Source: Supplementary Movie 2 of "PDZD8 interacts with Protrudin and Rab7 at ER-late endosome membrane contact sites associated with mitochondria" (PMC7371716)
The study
The authors ask where PDZD8, a membrane protein of the endoplasmic reticulum (ER), sits in cultured mammalian cells and how it relates to other organelles, using tagged proteins, truncated constructs, and light and electron microscopy.

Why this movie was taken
It is one of a set of live super-resolution (GI-SIM) movies of cells expressing a general ER marker, full-length PDZD8, or PDZD8 lacking its coiled-coil region. This one has full-length PDZD8-GFP overexpressed together with tagged Rab7. The methods give COS-7 cells for GI-SIM. Single panel. Green: PDZD8. Magenta: Rab7, a marker of late endosomes (probably BFP-tagged; not certain for this movie). Yellow: OMM, the mitochondrial outer membrane (probably a SNAP tag with a far-red dye). The first frame shows only the PDZD8 channel; the last shows all three. About 1 frame per second; printed clock 0 to 74 s; some frames in the file are repeats. Scale bar 2 µm.

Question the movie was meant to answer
How are the PDZD8, Rab7 and mitochondrial signals arranged relative to one another, and how does each move or change over about a minute?

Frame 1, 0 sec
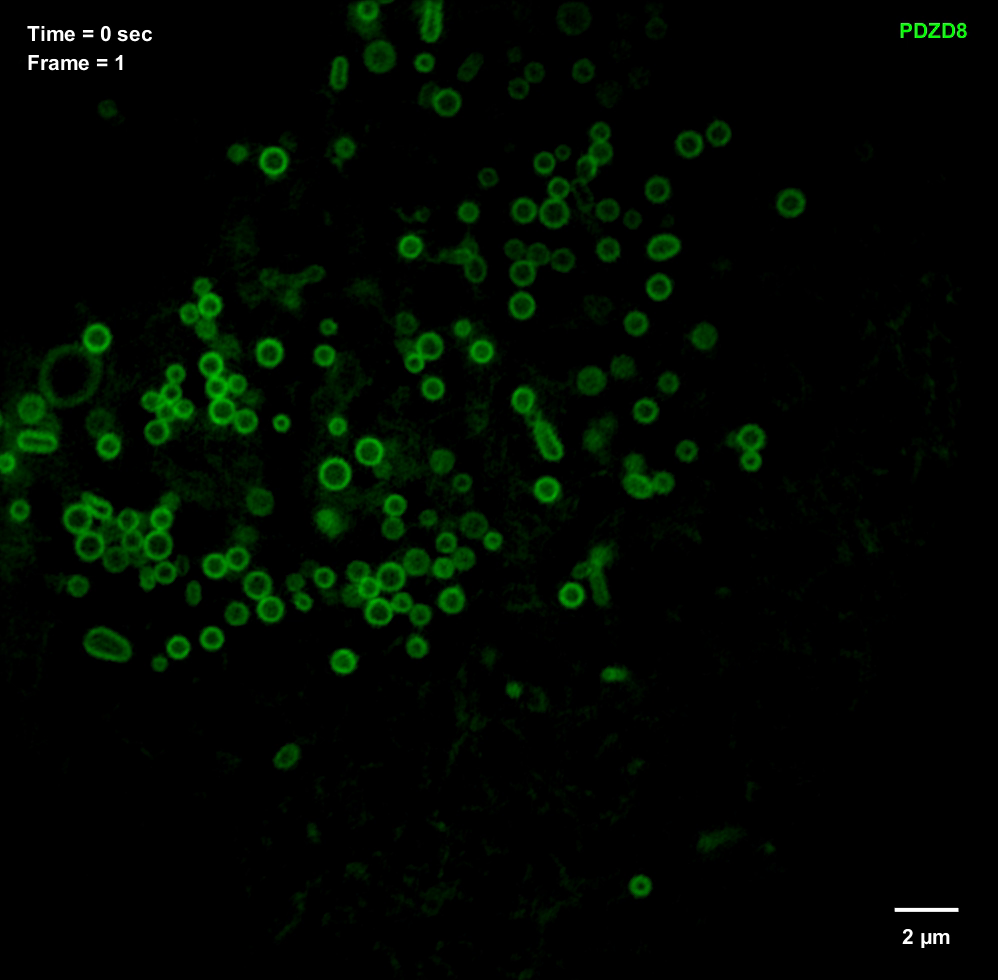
PDZD8 is anchored in the ER membrane by its N-terminus and faces the cytosol, where it carries a lipid-transfer (SMP) domain and, toward its C-terminus, a coiled-coil region. In other work that coiled coil binds GTP-loaded Rab7, the GTPase that marks late endosomes and lysosomes. Binding would hold ER against the endosome a few tens of nanometres apart or less, close enough for lipid to pass between them, while mitochondria may join as a third partner. The experiment overexpresses full-length PDZD8 with Rab7 and asks whether PDZD8 stays with the late endosomes as they move, and where mitochondria lie.

At the start, PDZD8 is far from evenly spread through the ER. It is concentrated around more than a hundred round bodies, mostly 0.5–1 µm across, with dark interiors, so it lies at their surface rather than in their lumen. Only faint patches and threads remain between them, probably the rest of the ER. The bodies crowd in clusters and thin out toward the periphery; a few are elongated, and one reaches about 2 µm. Their size and shape suit late endosomes wrapped by ER, but without the Rab7 channel this is inference. Light microscopy cannot separate the two apposed membranes, and overexpression probably exaggerates the coating.

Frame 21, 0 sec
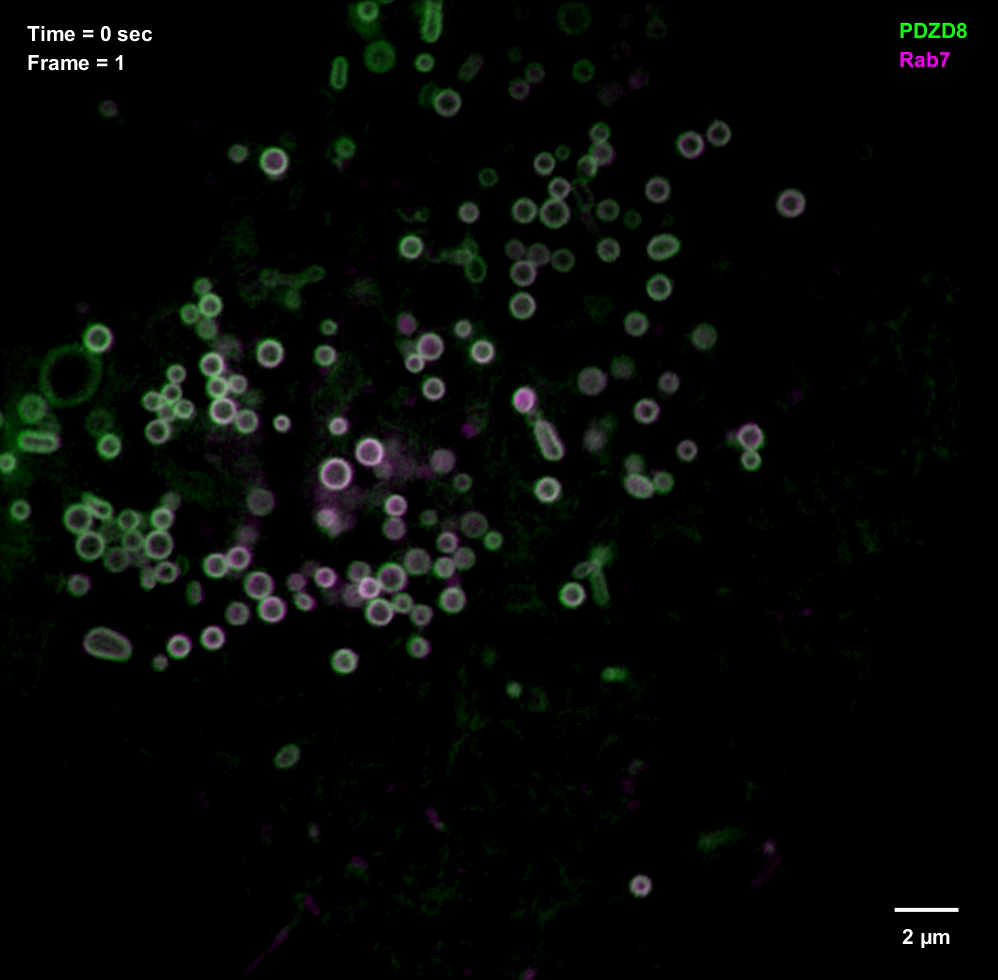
No time has passed, but the Rab7 signal now identifies most of the PDZD8-coated bodies as late endosomes or lysosomes. Rab7 outlines nearly every round body that PDZD8 outlines, with both concentrated at the rim and the interior dim. This fits PDZD8 being recruited by Rab7 on the endosome's cytosolic face, drawing ER membrane around it, though overlap at this resolution does not prove binding or distinguish wrapping ER from PDZD8 in the endosomal membrane itself.

The proportions differ between endosomes. Rab7 is relatively strong on those near the middle of the cluster and weaker on others with bright PDZD8, so the two do not scale simply; variable Rab7 loading is one possible reason. The 2 µm ring has almost no Rab7, so my earlier grouping of it with the late endosomes is doubtful. Conversely, small Rab7 spots and short tubules toward the sparse periphery carry little PDZD8, so Rab7 alone may not suffice for heavy coating.

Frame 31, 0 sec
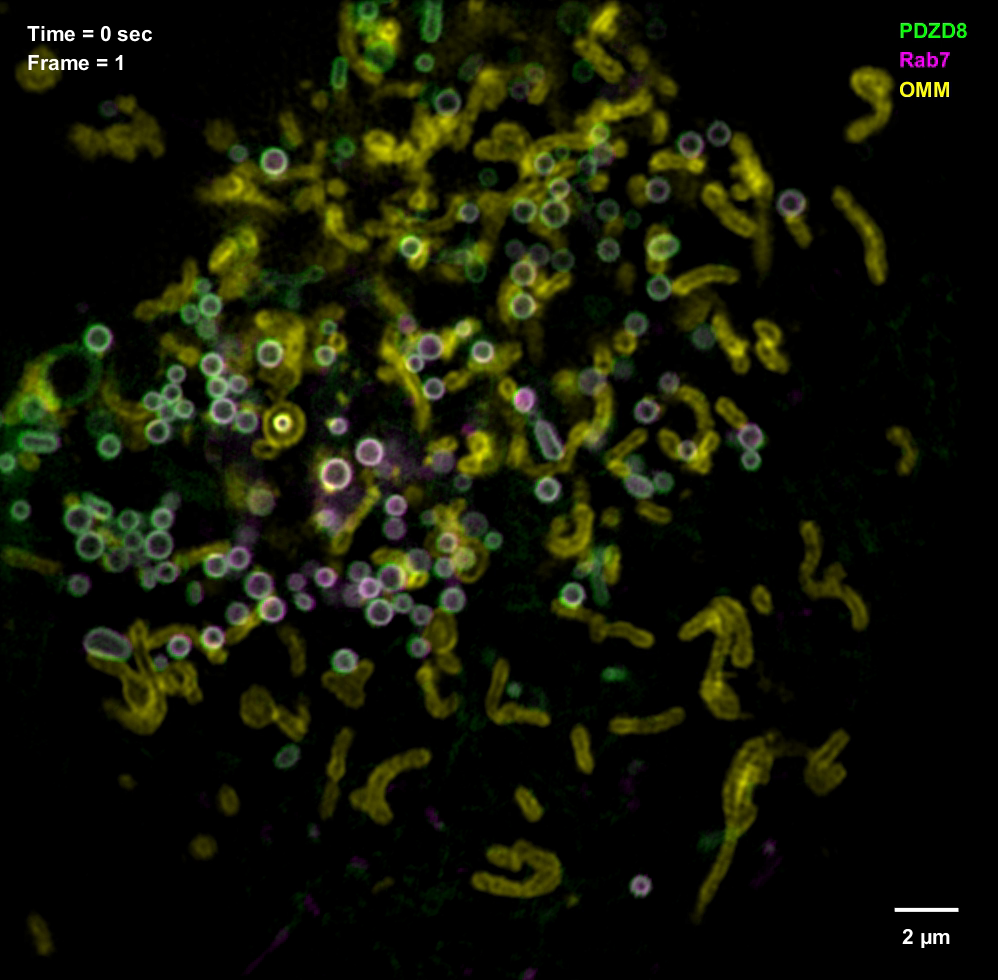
Mitochondria now appear as the possible third partner, and they associate with only some of the PDZD8-coated late endosomes; no time has passed. The outer-membrane marker outlines mostly short, separate tubules, some curled or swollen. PDZD8 and Rab7 do not trace these outlines, so PDZD8 is concentrated at endosomes rather than along mitochondria in general.

Many coated endosomes press against mitochondrial sides or tips, or sit in their bends. Most strikingly, a small endosome near the cell's middle lies inside a mitochondrion about 1.4 µm across, whose inner outline hugs the endosome and outer outline rings it. The mitochondrion is probably curved into a ring or cup; one optical section cannot say which. Such close wrapping suggests tethering, probably with ER between.

However, a large endosome cluster has few mitochondria within it, and many peripheral mitochondria have no endosome beside them. Coating therefore does not require a mitochondrial neighbour, and crowding could bring some together by chance. Whether pairs move together will be the better test.

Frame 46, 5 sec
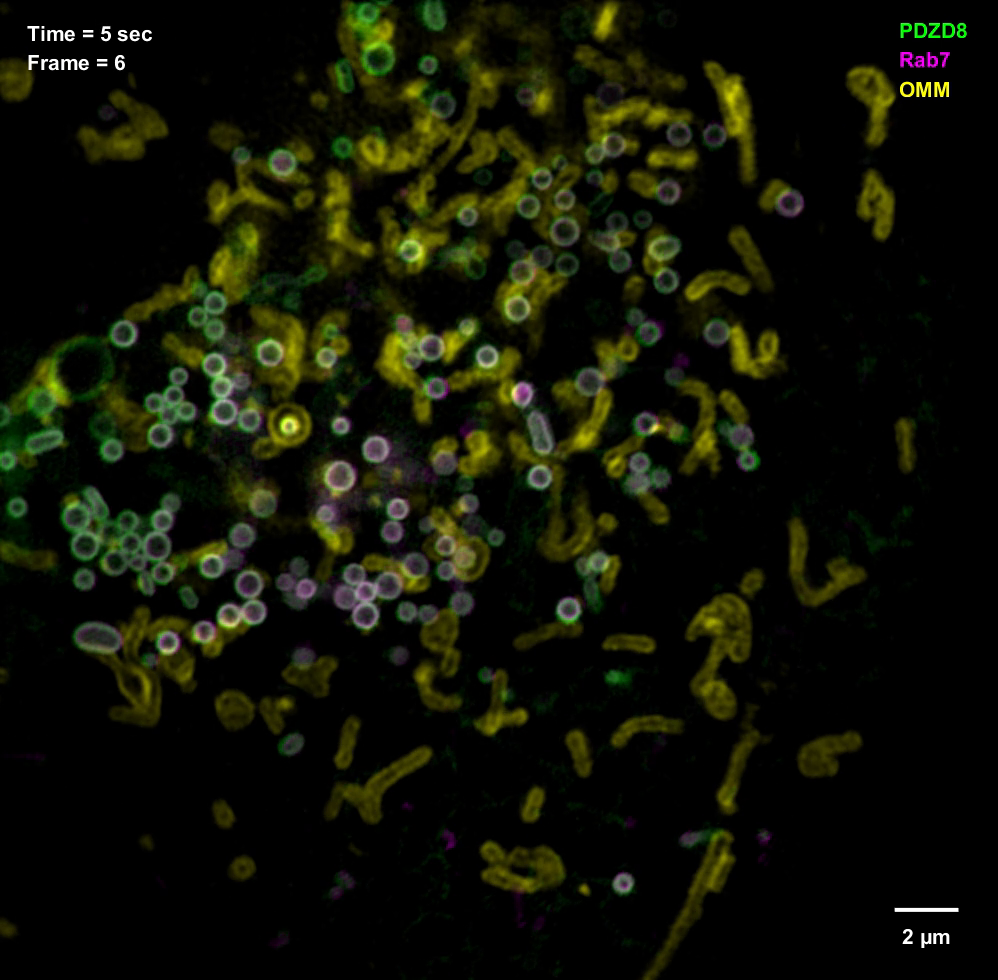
Late endosomes keep their PDZD8 coats as they move: most rims carry both PDZD8 and Rab7 after shifts of a few tenths of a micrometre, and a lone peripheral endosome travels about 0.4 µm with its coat intact. PDZD8 is therefore retained or replenished during movement, perhaps with wrapped ER carried along. The small, PDZD8-poor Rab7 spots and tubules are rearranged across the periphery, probably by microtubule transport, too fast to follow one by one.

Some mitochondrial partners also stay together. The mitochondrion curled around an endosome drifts with it, a bright endosome below the middle keeps touching a mitochondrion that shifts and bends beneath it, and a peripheral mitochondrion swings around a Rab7-rich endosome without leaving it. This favours tethering, though five seconds cannot exclude shared drift.

A long peripheral mitochondrion becomes two segments, the outer one extending outward. A PDZD8- and Rab7-bearing body lies near the gap, but fission and the sliding apart of overlapping mitochondria look alike here.

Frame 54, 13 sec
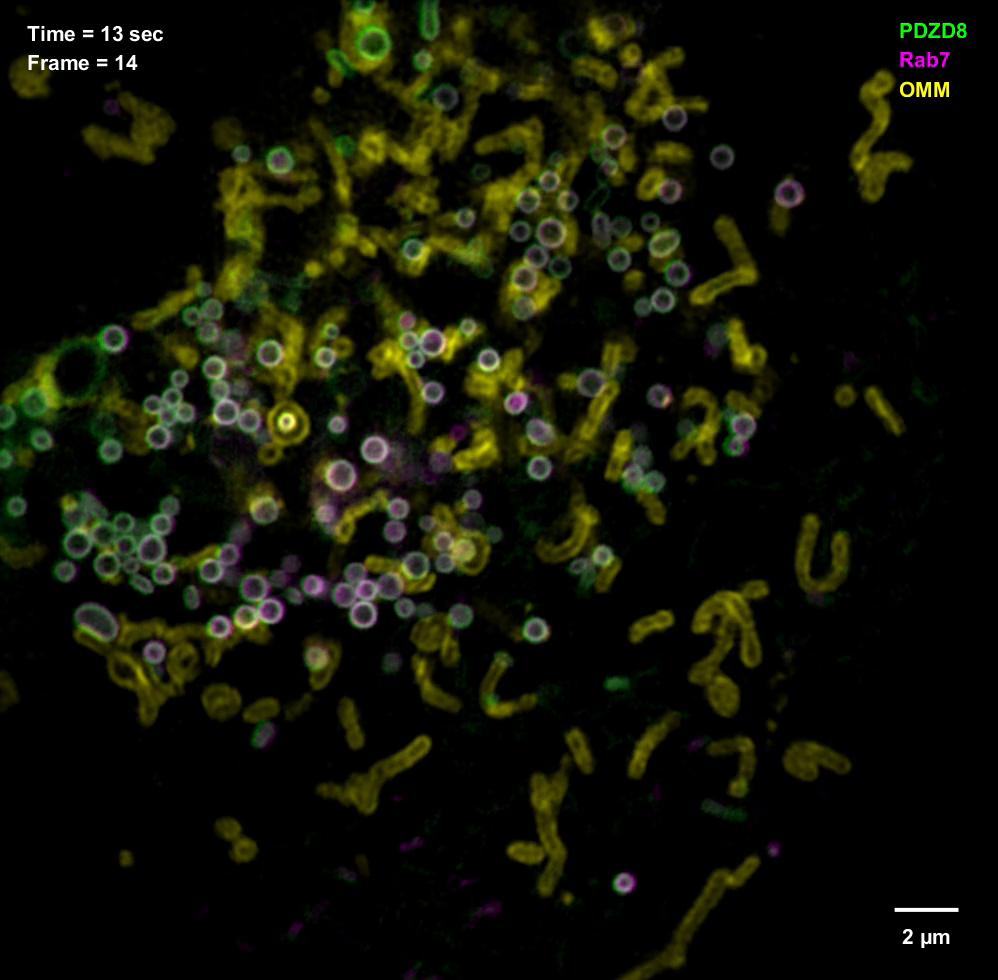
The late endosomes change shape without losing their coats, so PDZD8 accommodates deformation as well as movement. A rod-shaped endosome about 1.4 µm long becomes nearly round after about 10 s, still outlined by PDZD8 and Rab7. Membrane relaxing as pulling forces fall could explain this, but so could the rod tipping end-on within the thin optical section. Another elongated endosome, at the edge of the large cluster, also turns and rounds temporarily.

Contacts with mitochondria differ in durability. The encircled endosome remains inside its mitochondrion, and the peripheral Rab7-rich endosome keeps its partner as the mitochondrion passes to its other side, which supports a flexible tether. In contrast, one brightly coated endosome travels about 1.2 µm and ends with no mitochondrion beside it, so PDZD8 retention does not need a third partner.

Mitochondria also remodel away from endosomes: one bends into a U, and two at the periphery meet without a visible coated endosome, although touching does not establish fusion.

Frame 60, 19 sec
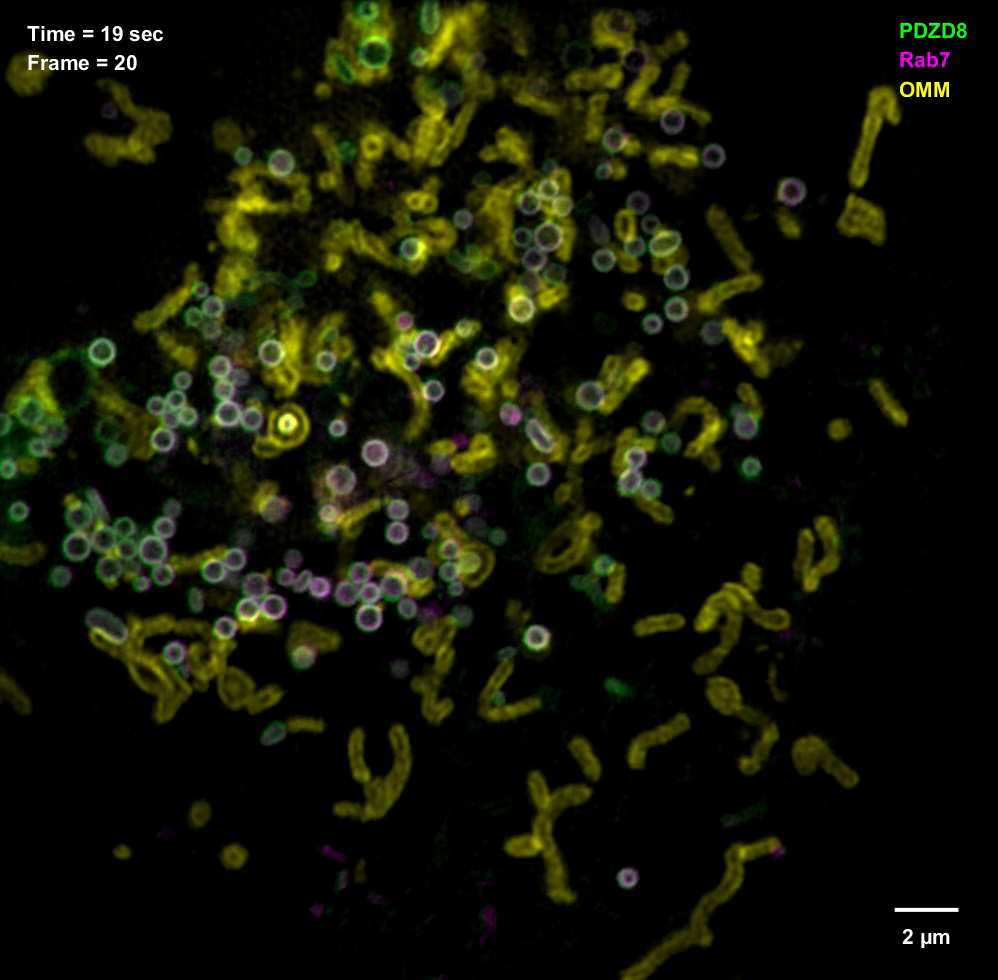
PDZD8-coated late endosomes hold onto some mitochondria while those mitochondria change shape, which suits a flexible contact rather than a rigid clamp. Right of the cell's middle, a mitochondrion shortens and broadens over a few seconds while a large coated endosome stays against its flank. The oval endosome below the large cluster narrows and shifts about 0.4 µm together with the mitochondrial loop beside it, and the encircled endosome remains enclosed.

The endosome shape change also reverses. The central rod that had become nearly round, about 0.9 µm across, is a rod of more than 1 µm again by 18–19 s, its rim still carrying PDZD8 and Rab7. Renewed pulling by motors could do this, as could reorientation within the optical section.

At the far periphery, the two mitochondria that met at about 6–8 s part again at 19 s, one as a rod and the other as a compact, folded piece. Parting of two touching mitochondria explains this without fission. The nearest clearly coated endosome is about 2 µm away, so a visible coated partner is not needed.

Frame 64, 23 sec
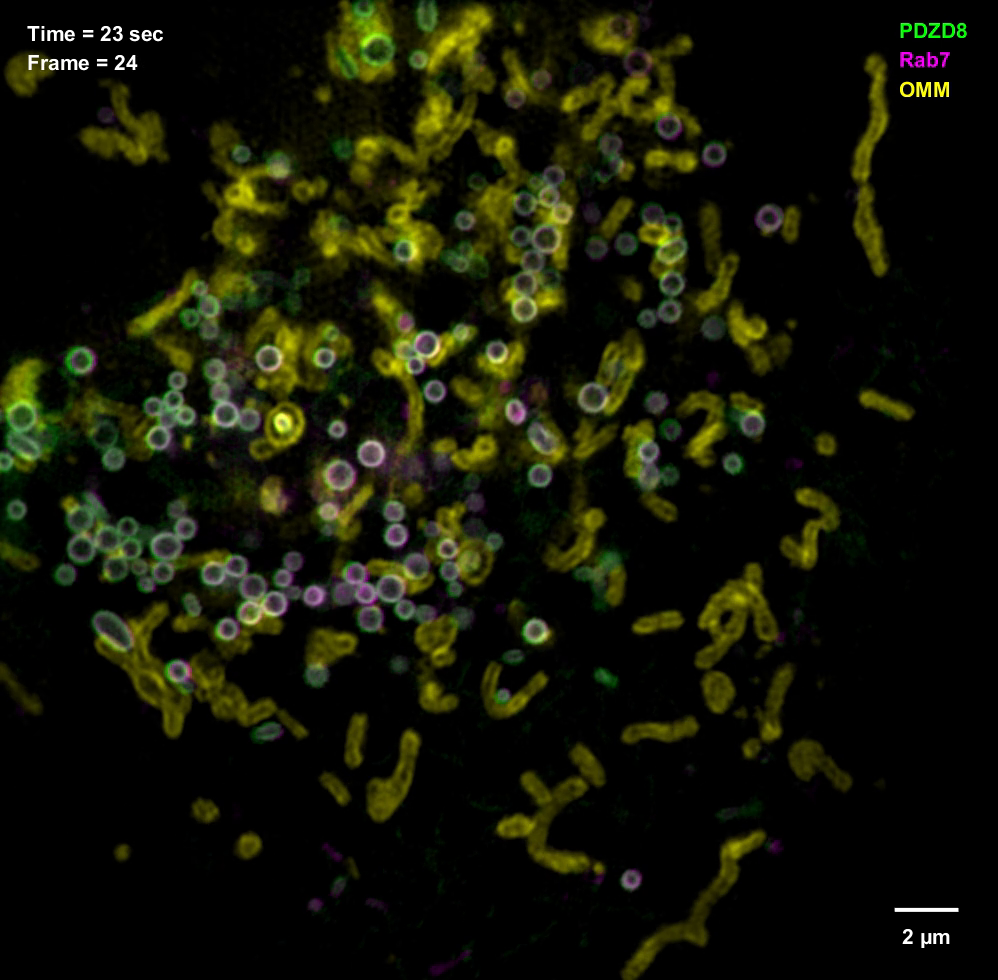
The PDZD8-coated late endosomes move around mitochondrial surfaces without losing their coats, which again suits a flexible contact. The peripheral Rab7-rich endosome covers about 1 µm in a quick step, passing from one side of its mitochondrial partner to another, while that mitochondrion moves little. PDZD8 and Rab7 briefly come apart on it mid-move, then realign once it slows; sequential recording of a fast endosome explains this better than coat loss. The encircled endosome stays enclosed, and the oval one stays at the tip of its mitochondrial branch.

Mitochondria remodel faster where coated endosomes are scarce. A forked mitochondrion below the large cluster resolves into three separate pieces, over 2 µm from the nearest clearly coated body, and two peripheral loops open into hooks or S-shapes. Fission and the parting of overlapping tubules remain possible.

The two far-peripheral mitochondria that had just parted touch again from 20 s, the compact one having unfolded into a rod aligned end to end with its neighbour, so their contact is repeatedly made and broken rather than fused.

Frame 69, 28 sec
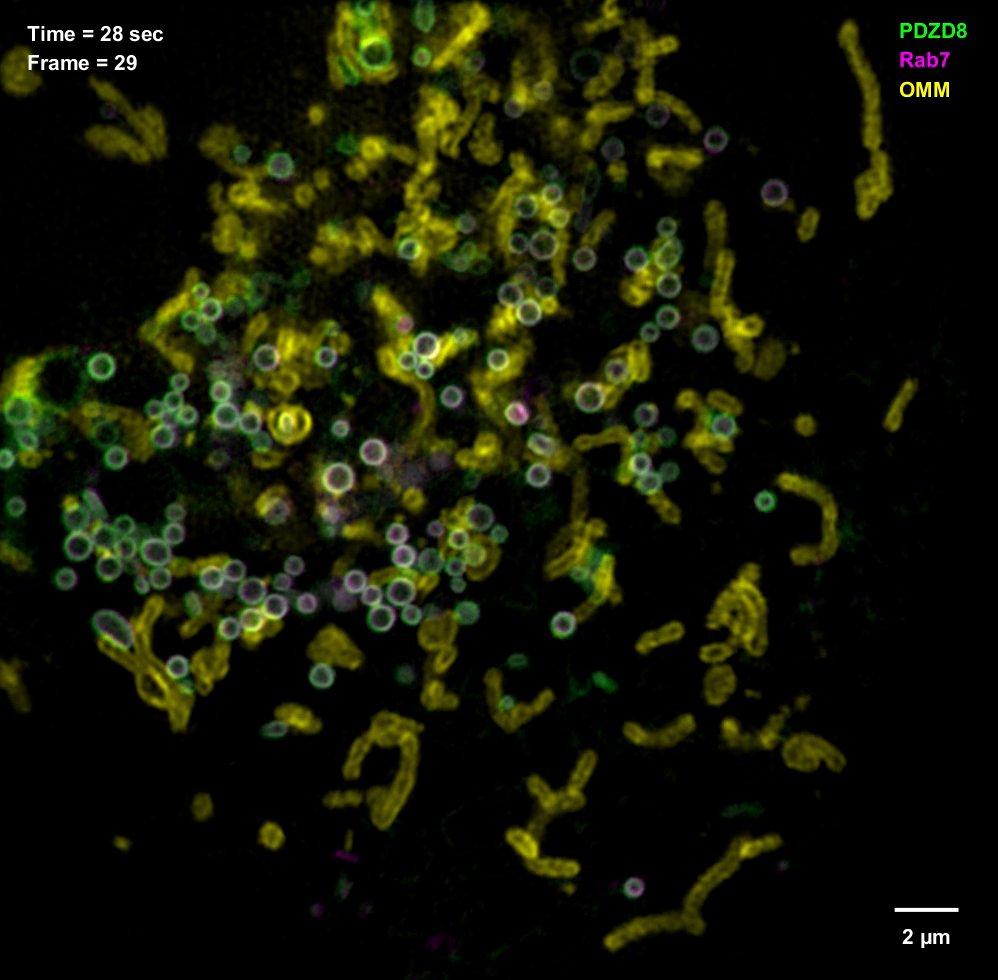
A mitochondrion appears to tow a coated late endosome, good evidence for a load-bearing contact. From beneath a bright endosome below the middle, a mitochondrial arm lengthens between 24 and 27 s until it reaches the mitochondrion beside an irregular PDZD8 patch. The arm then shortens, and the endosome at its tip shifts about 0.9 µm toward the patch in roughly a second, coat intact; one motor track carrying both remains possible.

Other contacts break. The peripheral Rab7-rich endosome is now about half a micrometre clear of its mitochondrion, with its rim intact. Another endosome runs more than 2 µm outward, probably on microtubules, then partly reverses; its PDZD8 and Rab7 separate only while it moves fast, again suggesting sequential recording.

The encircled endosome lengthens into a short rod while its mitochondrion changes from concentric rings to an oval with a bar on either side. A sleeve or cup tilting away from end-on view would do this, making true enclosure likelier. Below the clusters, two mitochondria meet as an arch with no coated endosome at the junction; fusion remains unproven.

